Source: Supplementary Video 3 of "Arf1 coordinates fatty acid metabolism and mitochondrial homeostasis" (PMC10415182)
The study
The authors use budding yeast and human cells to ask what Arf1 does for mitochondria and lipid metabolism. In yeast they compare normal Arf1 with Arf1-11, a temperature-sensitive version carrying three amino acid changes (K38T, E132D, L173S).

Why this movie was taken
It is one of four comparable films (Arf1 or Arf1-11, at 23 °C or after a shift to 37 °C). Here living yeast express Arf1-11 fused to GFP (green) and the mitochondrial protein Tom70 fused to mCherry (apparently the magenta signal), at 23 °C, the permissive temperature. Films were taken over 2 min by sequential image acquisition on a high-resolution microscope and deconvolved. The first and last frames show different fields, so the file probably joins several clips, with still or repeated frames. Arrows were added by the authors: yellow for sites they scored as fusion, white for fission. No clock or scale bar is visible in the two frames seen; the frame interval is not stated.

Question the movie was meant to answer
How do mitochondria behave in these cells at 23 °C, and where is the Arf1-11 signal relative to them?

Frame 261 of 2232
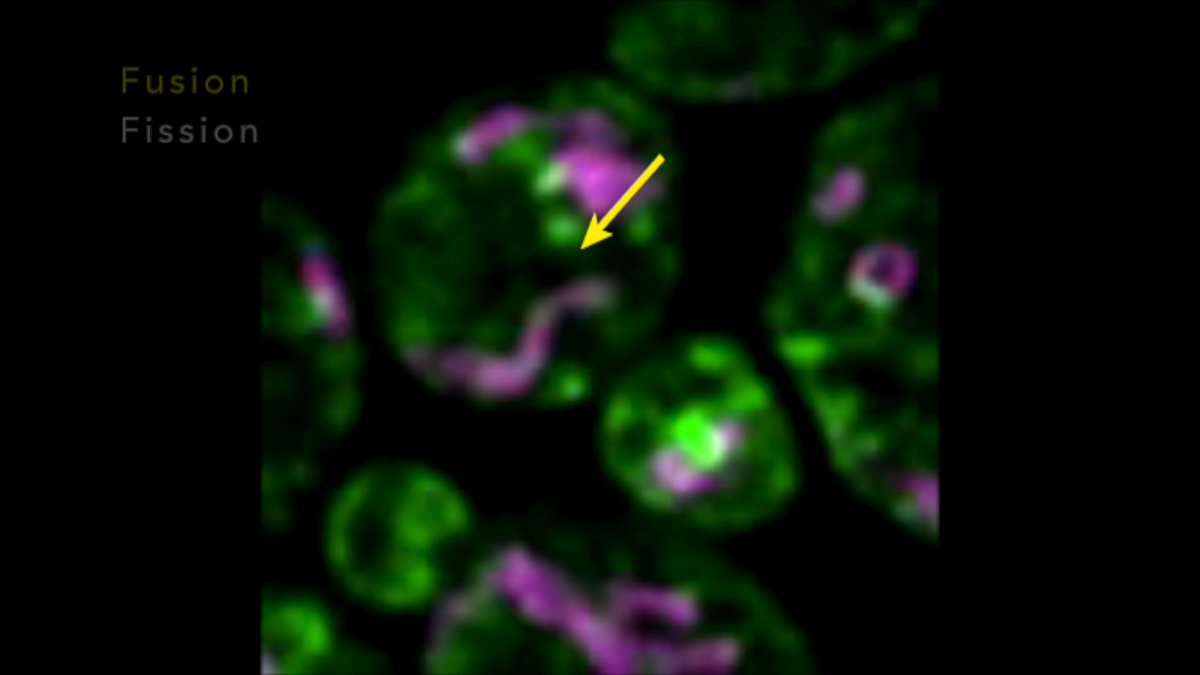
These budding yeast carry mitochondria as branching tubules whose outer membrane is marked by Tom70, with Arf1-11 tagged in the same cells. In yeast generally, Fzo1 and Mgm1 fuse the outer and inner membranes, while Dnm1 constricts and cuts the tubules, and the balance of the two sets the network's shape. Arf1 cycles between a soluble GDP form and a GTP form that inserts into membrane and recruits coats and lipid-modifying enzymes, classically at the Golgi, which in yeast is scattered as separate cisternae. The film asks whether mitochondria still join and divide when Arf1-11 is at its permissive temperature, and whether the protein sits where they do so.

At this moment the mitochondria are mostly tubular: the central cell has a bent tubule reaching inward from its cortex and a denser mass opposite, and a neighbour holds a branched network. The authors' fusion arrow points into the gap between that tubule's free tip and the mass, so the two are still apart in this plane. Arf1-11 forms puncta, probably Golgi or endosomal, over a weaker diffuse pool. Several puncta abut mitochondria, including beside the mass and against one ring-shaped profile, but at this resolution closeness does not prove contact.

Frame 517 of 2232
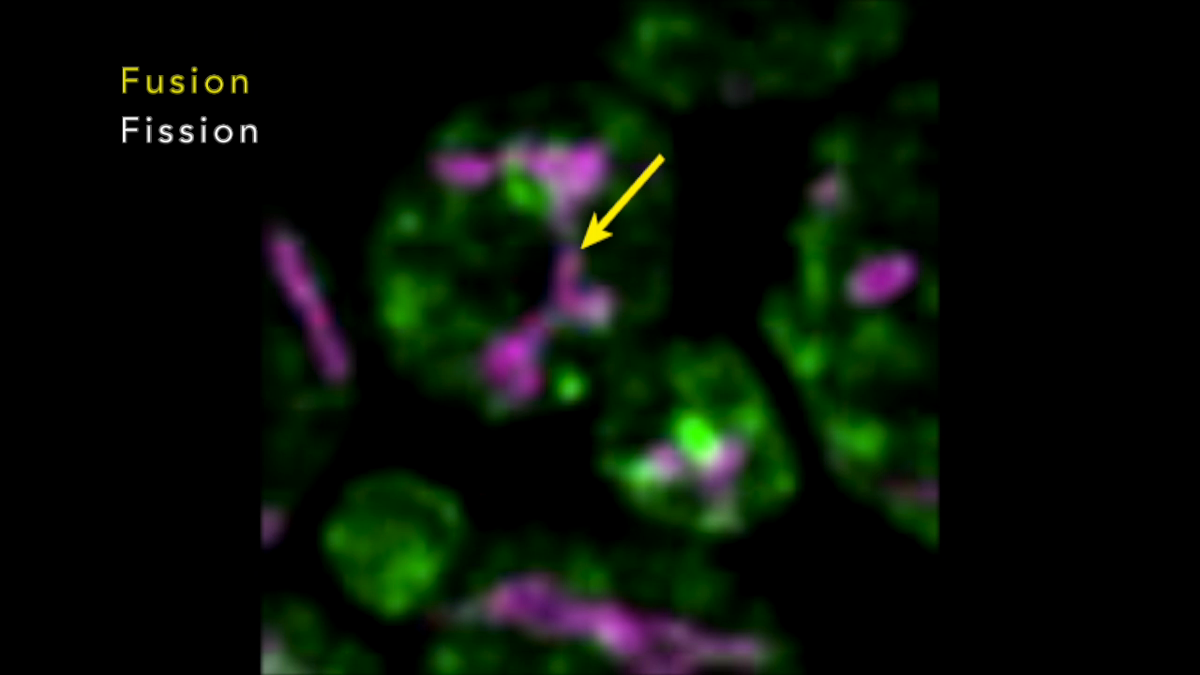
The mitochondria in the central cell now meet, consistent with the fusion the authors scored. The gap stayed open for most of the interval while the upper mass intermittently pushed a short protrusion toward the lower tubule; only late did a thin Tom70-marked bridge span it, leaving the lower mitochondrion branched. Fzo1 probably tethered and merged the outer membranes, with Mgm1 then joining the inner ones, but Tom70 continuity cannot show inner-membrane fusion, and tubules touching or overlapping below resolution would look similar. The bridge is faint and narrow beside the arrow. The lower tubule's tip also looked briefly separated and then reconnected, which could be break and rejoining or simply a segment leaving the focal plane.

Arf1-11 puncta persist beside the upper mass, and one accompanied the lower tubule's tip, whose side branch still carries overlapping signal. None sits clearly on the new bridge, so Arf1-11 is near the fusing partners, without showing that it acts there.

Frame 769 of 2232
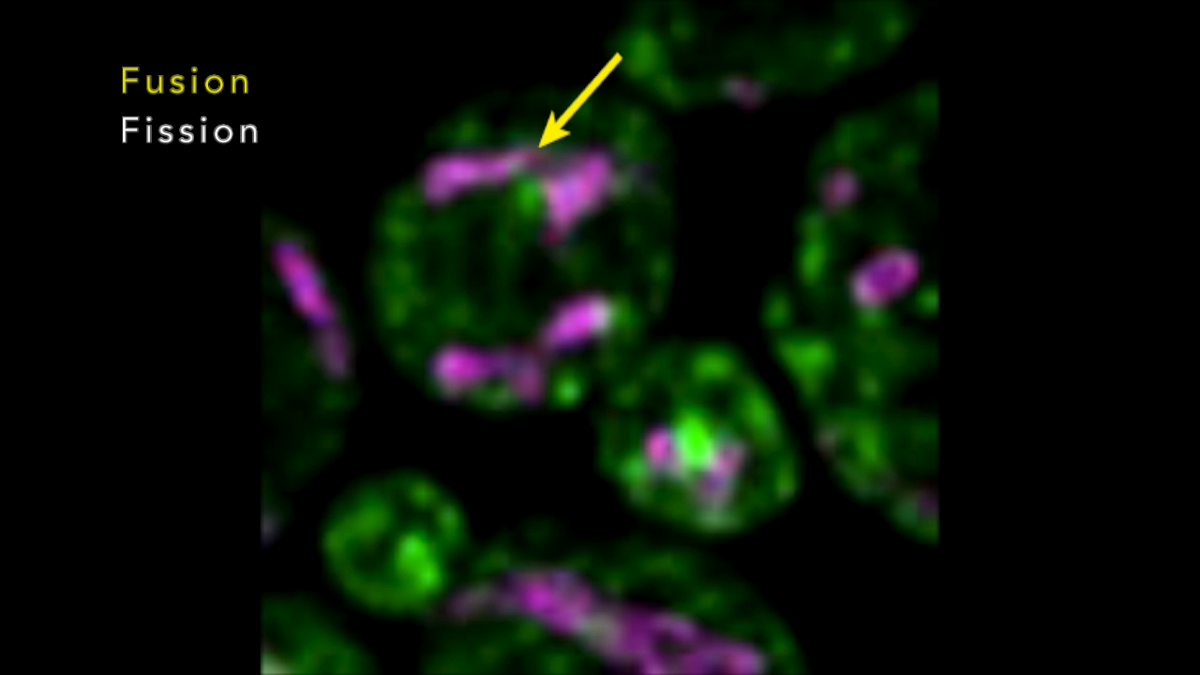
The first bridge strengthens before the recording runs out: over the next two views Tom70 along it nearly doubles, to over half the lower tubule's level, and the lower mitochondrion becomes an even Y. That favours Fzo1-mediated merger over passing contact. The same views then start again with a new arrow, so the bridge's later absence is the starting state, not fission.

In this replay the authors score a join between the short cortical tubule and the dense mass. Tom70 between them never falls to background, as it did across the lower gap. It is weakest near the start, at about a quarter of the short tubule's level, becomes nearly as bright as that tubule by mid-recording, and is narrower again at the current frame. Reversible Fzo1-mediated tethering could do this, but so could a permanent thin neck, or two close ends blurred together, shifting through the focal plane. A new fusion is less clear here than below.

Arf1-11 puncta stay against the mass, just beneath this junction, and partly overlap Tom70. This association is closer than at the first site, but a neighbouring Golgi or endosomal compartment could produce it without Arf1-11 acting in fusion.

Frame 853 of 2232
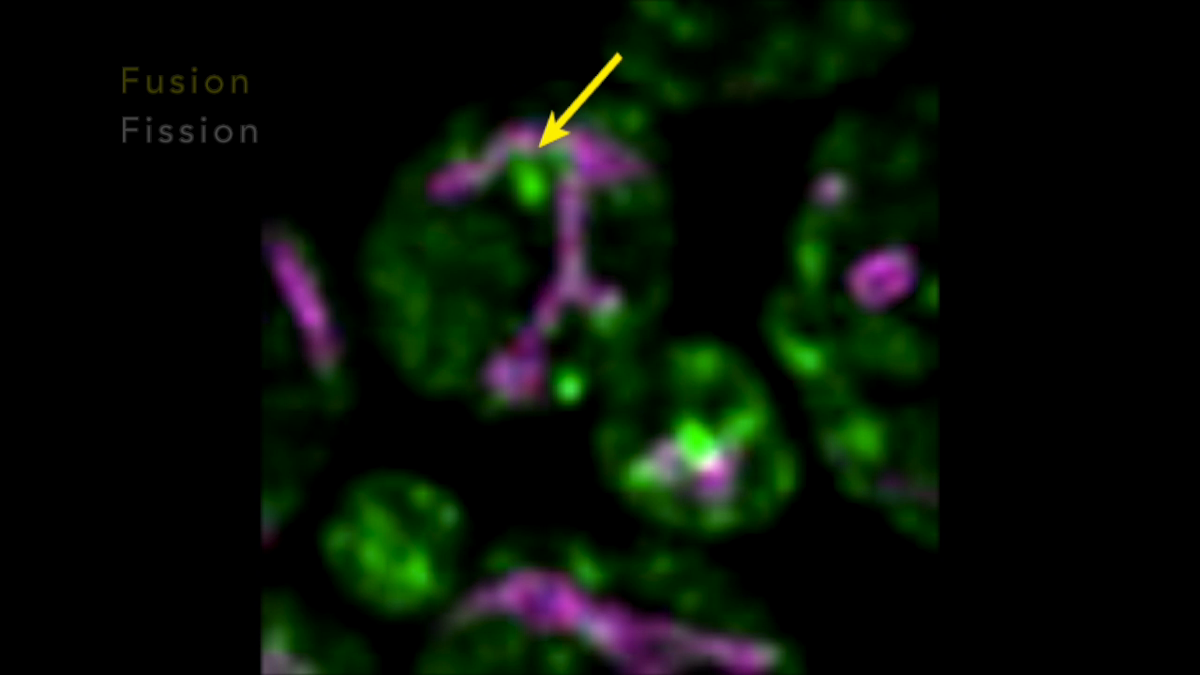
The central cell's mitochondria end as one branched network. The upper junction weakens once more, then recovers and holds through the last four views as a continuous arch. Tom70 there is no stronger than it was midway through this recording, so the arch is better read as a fluctuating thin connection that persists than as a clearly new fusion. The lower join is the firmer one: from complete separation, the mass extends downward and meets the lower tubule. This link starts faint, then becomes an even, Y-shaped tubule as the mass thins, so existing mitochondrial membrane is probably being drawn out along the cytoskeleton rather than newly made. Fzo1-mediated merger fits, though matrix continuity remains untested. It is the bridge already seen, now replayed, so it is not a second event.

An Arf1-11 punctum brightens beneath the upper junction and stays in the arch's hollow, largely beside Tom70. A punctum there was about as bright near the start, when the junction was weakest, so its brightness does not track joining. It could mark a contact site or simply a Golgi or endosomal cisterna moving through focus. The lower bridge forms without a comparable bright punctum at its join, so bright Arf1-11 accumulation does not accompany every fusion here.

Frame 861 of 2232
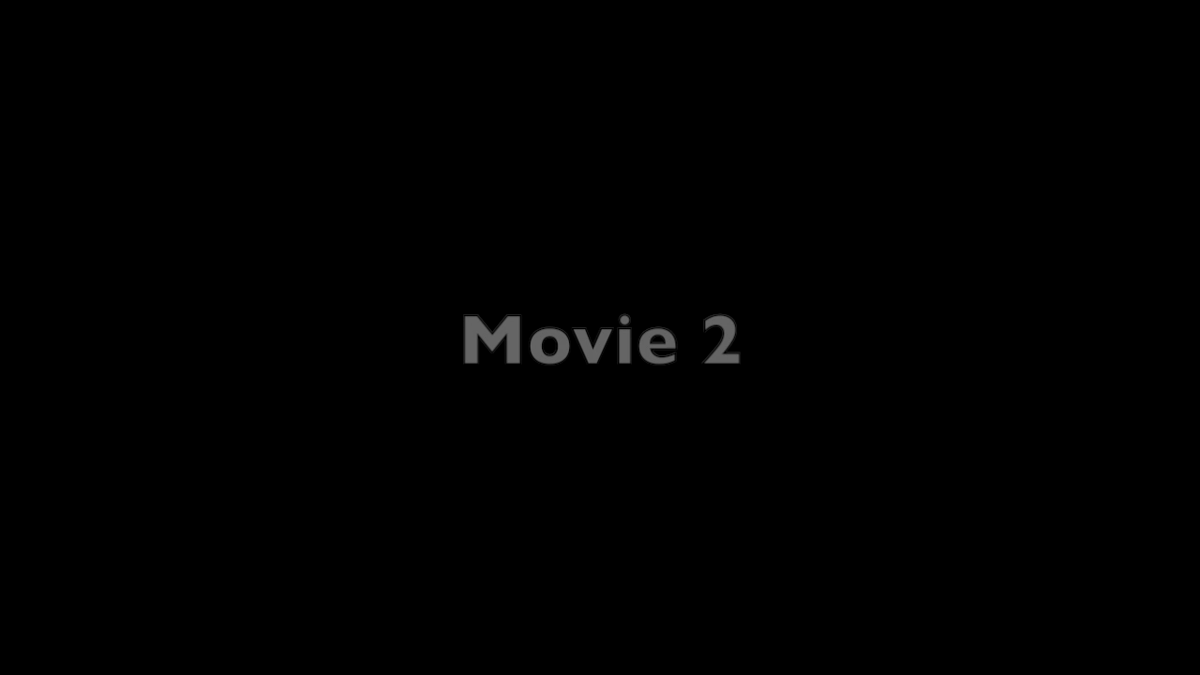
No cells are in view now: a title card ends the first recording and announces a second, so the signals vanish because of the edit, not because the mitochondria or Arf1-11 changed. The central cell's mitochondria were last seen as one connected, Tom70-marked network, so the recording ends before showing how long those joins last.

That recording supports a limited conclusion: at 23 °C, mitochondria in cells carrying Arf1-11 can still meet and apparently fuse, with Arf1-11 puncta close to some junctions but not clearly on all of them. It says little about division, because the events followed so far were joins. The next recording probably shows other cells, so its mitochondria should not be read as a later state of this network. Arf1-11 puncta recurring at joins or breaks there would strengthen the association, though not prove a role.

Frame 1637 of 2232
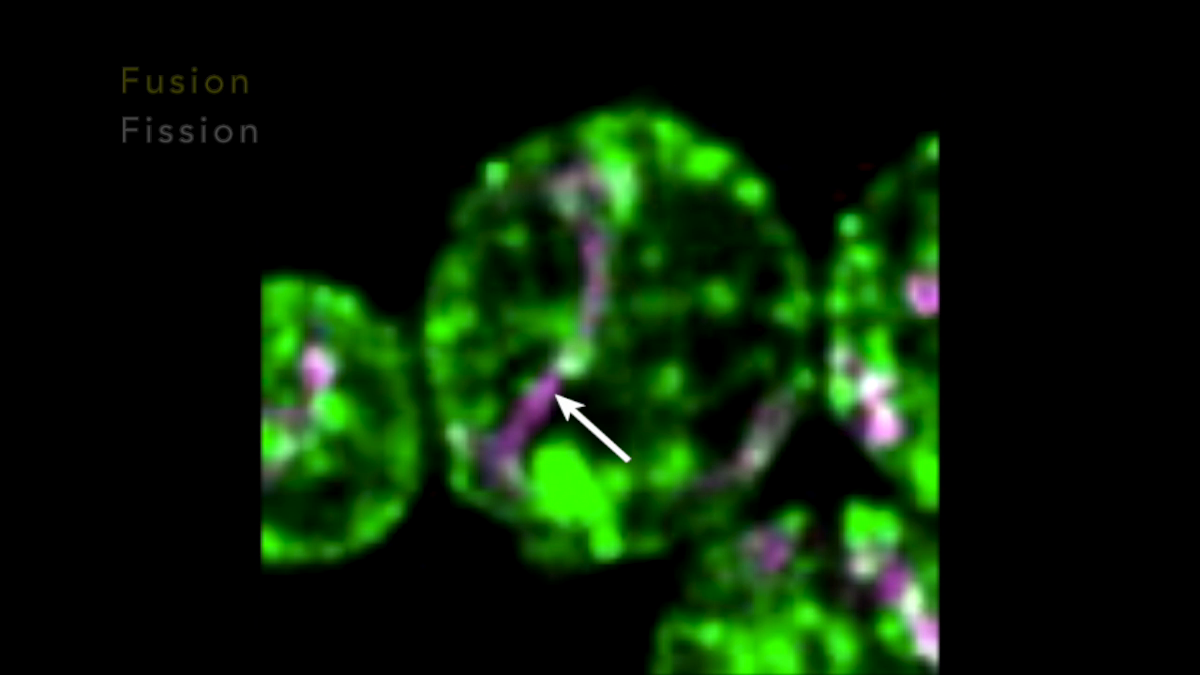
In the second recording, now over, one cell's thick cortical mitochondrion parted where it was already narrow. Tom70 across that waist stayed at nearly half its neighbours' level for most of the first seven views, fell below a fifth, partly returned, then was nearly lost in the last three as the ends drew apart. Reclosing before final parting fits reversible constriction, probably by Dnm1, or a neck slipping through focus. The fusion scored in its replay was less secure: an interior tubule's tip met the cortical arc about when the waist first opened, but Tom70 at the contact stayed at about a quarter of the tubule's level and the tip stood apart again at the end. Arf1-11 outlined the cell periphery and formed patches beside that tip and along the same tubule, with no bright accumulation at the cut.

A third recording now opens on other cells. A long mitochondrial tubule crosses one cell between opposite cortices, and the authors score a division along it, but it is not yet severed. Tom70 runs down a thin upper arm to a bend, overlaps there with an Arf1-11 punctum, and continues into a thicker lower segment; the fission arrow points just below that punctum. In yeast, ER contacts mark many division sites beside Dnm1 [PMC3654481], but neither is labelled here. A much brighter Arf1-11 accumulation lies near the lower segment's cortical end, away from the arrow, so Arf1-11 abundance alone does not predict the site. Lasting separation of the arms would support fission over a focal shift.

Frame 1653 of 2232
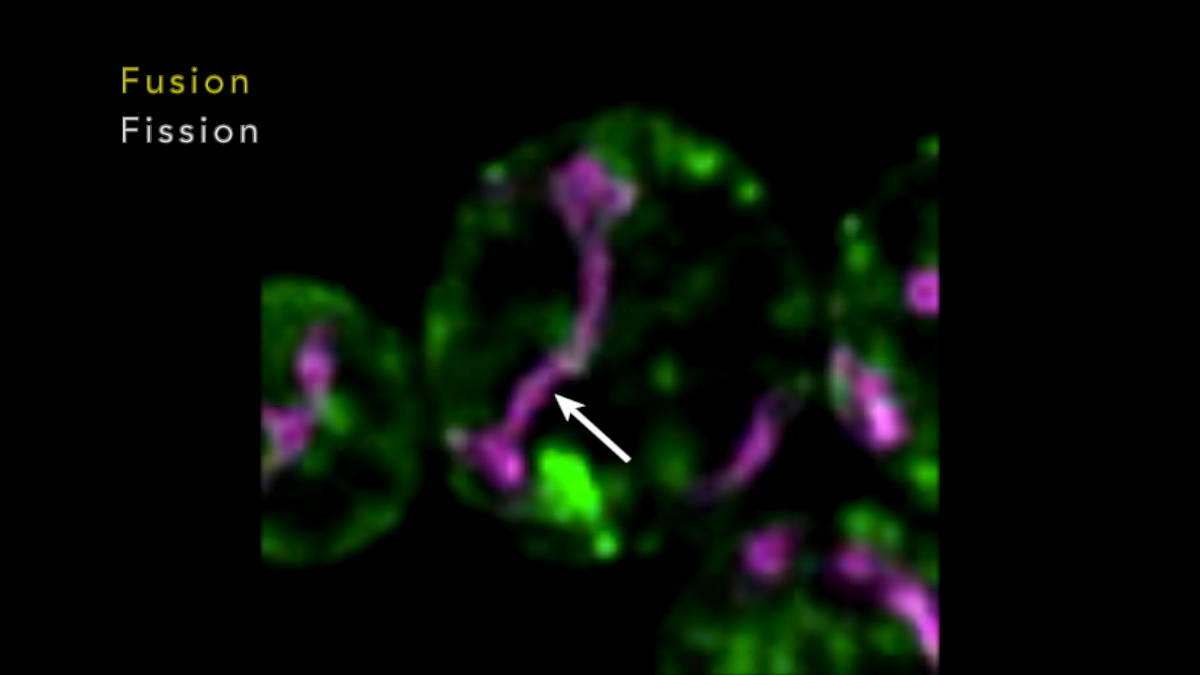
The mitochondrion scored for division is still one tubule: Tom70 now runs without a clear break from the upper cortical knob, through the kink and past the fission arrow to a broadened end at the opposite cortex. Division has therefore not happened in this view. The tubule narrows slightly at the kink, which could be early Dnm1 constriction or simply a bent tubule crossing the focal plane.

Arf1-11 falls in one step to little more than a third of its previous signal across the whole field, in every cell at once, while Tom70 hardly changes. Mitochondria only look stronger because the overlying Arf1-11 signal is weaker. Simultaneous loss from separate cells points to a change in acquisition or display scaling rather than Arf1-11 leaving membranes. These are successive views, each held for several frames, so mitochondrial shape can be compared between them even though Arf1-11 intensity cannot.

Weak Arf1-11 signal still overlaps Tom70 at the kink, so the earlier impression of a bright punctum there partly depended on overall brightness. The large Arf1-11 accumulation persists beside, but separate from, the lower mitochondrial end, and probably represents another compartment or an aggregate.

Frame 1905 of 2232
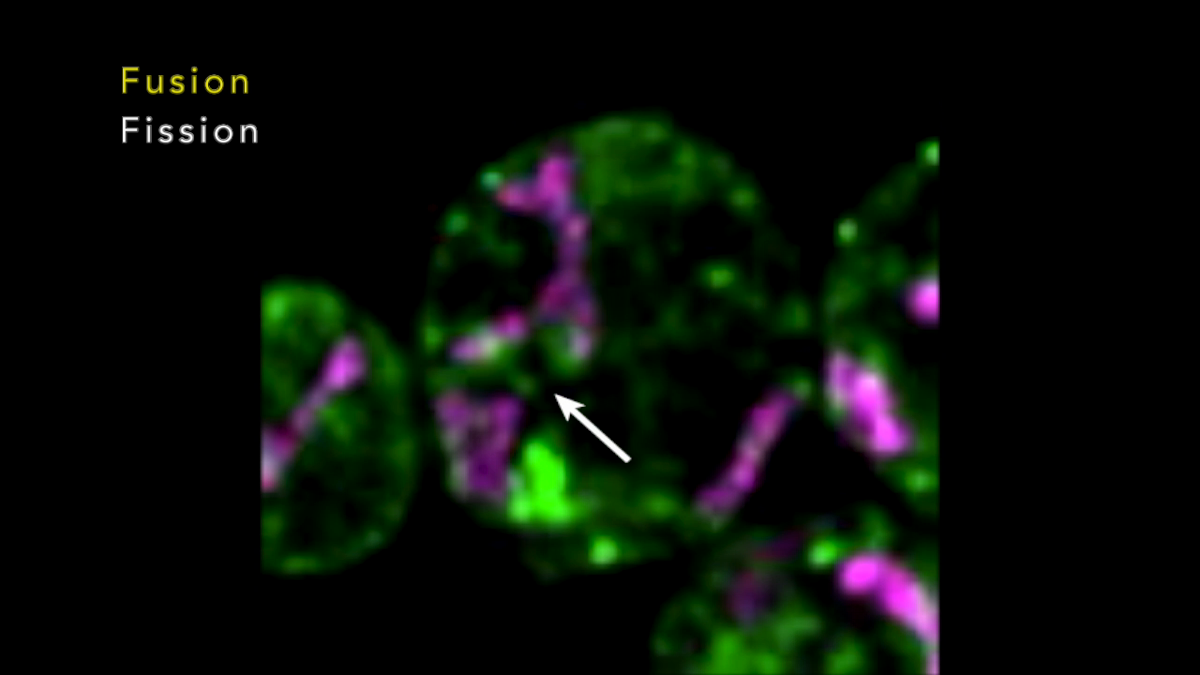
The mitochondrial tubule divides at the scored site. It straightens, thins briefly just below the former kink and recovers, then thins again and parts into a free-tipped upper arm and a lower stub that shortens into the cortical mass. The gap is complete for the last seven views, favouring Dnm1-type scission over a focal shift, although Dnm1 is not labelled. If twenty views span the stated two minutes, the final thinning takes roughly 20 s; in wild-type yeast, constrictions marked by ER-mitochondria tethers resolve into two tips within 15-60 s [PMC3654481].

This cut does not isolate the two halves. As the tubule thins, the lower mass pushes a finger up along the cortex, and the upper arm then sends a side branch toward it; by the view where the gap is complete, Tom70 runs continuously between them. Outgrowth from both sides favours extension and Fzo1-dependent fusion over a tubule drifting into focus. The link holds for about five views, thins, and is interrupted above the mass at the current frame, which could be a second division or a focal shift.

Weak Arf1-11 signal stays on the upper arm beside the cut and remains at its new tip; a small punctum also sits in the gap, off either end. Some overlaps the side branch near its broken end. That places Arf1-11 at a division site before and after separation, without showing that it drives the cut. The large accumulation stays beside the lower mass.

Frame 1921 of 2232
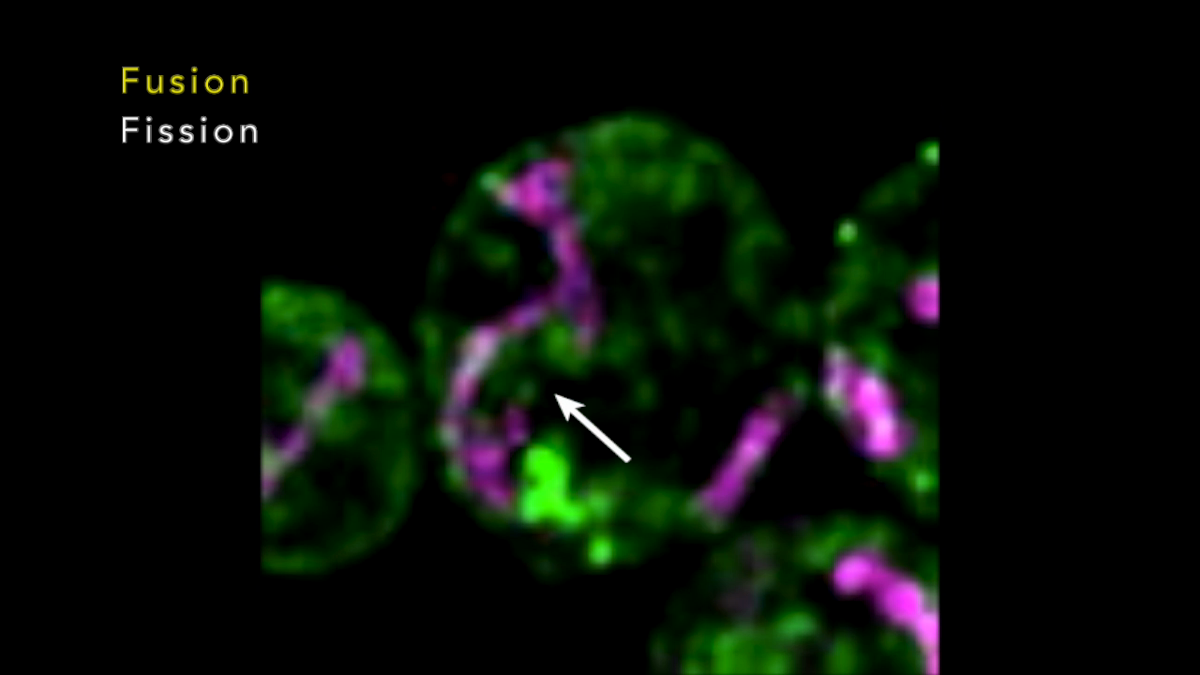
The side branch again links the upper arm to the lower mass: Tom70 runs unbroken along the cortex, across the gap seen one view earlier, and is about as strong at the junction as before that gap. My suggestion of a second division is therefore weakened. The branch probably stayed intact and partly left the focal plane, although a brief break followed by Fzo1-dependent re-fusion would look similar.

The scored cut, by contrast, stays open. The upper arm keeps its free tip, and the lower mass retains only a short spur on the facing side, probably the remnant of the severed tubule. Scission has thus removed one connection while the cortical route keeps the outer membrane continuous, so the network is remodelled rather than fragmented.

Arf1-11 still overlaps Tom70 on the side branch, now along an intact tubule, and lies mostly beside the free tip. Its overlap is therefore not restricted to breaks.

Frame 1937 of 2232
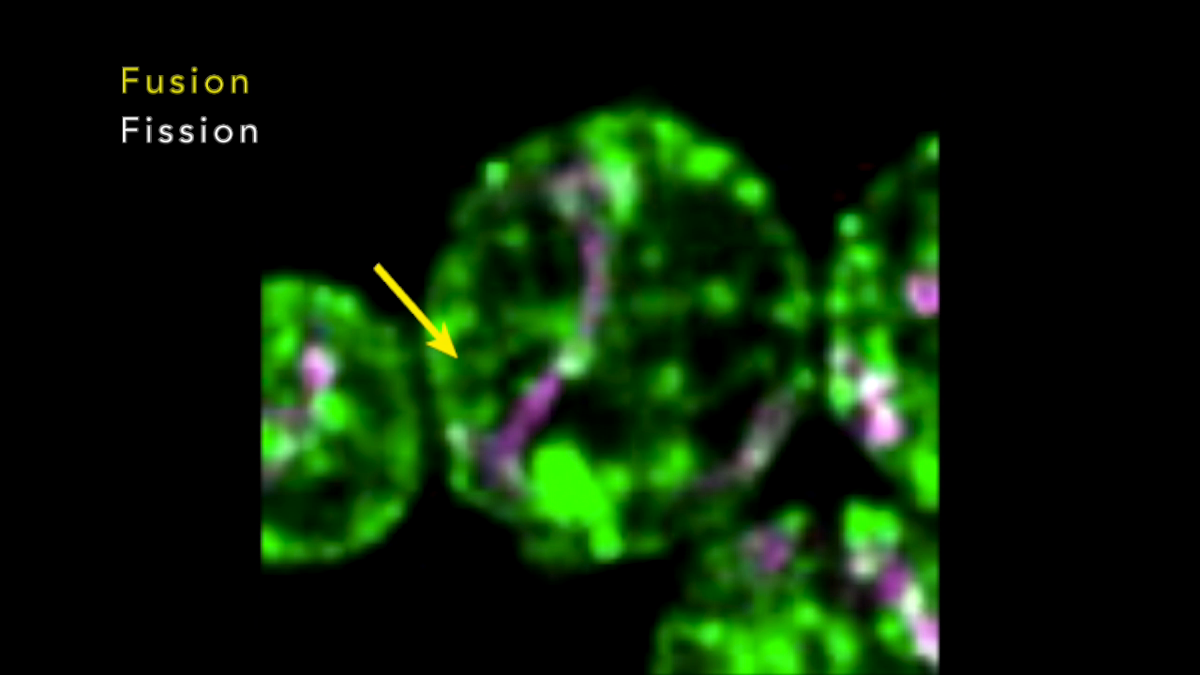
The division has not been reversed: the film has returned to the third recording's starting state, before the cut. The kinked tubule is whole again, with an Arf1-11 punctum overlapping Tom70 at its bend, as when this cell was first shown. Neighbouring mitochondria and Arf1-11 brightness change in every cell at once, which re-fusion at one site would not cause.

The authors now score fusion along the cortex, where the finger from the lower mass and the side branch from the upper arm met in the first showing. No Tom70-marked tubule fills that space yet, so the branch was probably formed by extension and Fzo1-dependent merger, though the starting gap could still reflect mitochondria outside the focal plane.

Arf1-11 forms a band running from the kink toward this cortex, and a small spot overlapping weak Tom70 lies beside the lower mitochondrial end. Either could be a nearby Golgi or endosomal membrane; whether they mark the future junction must be judged as it forms.

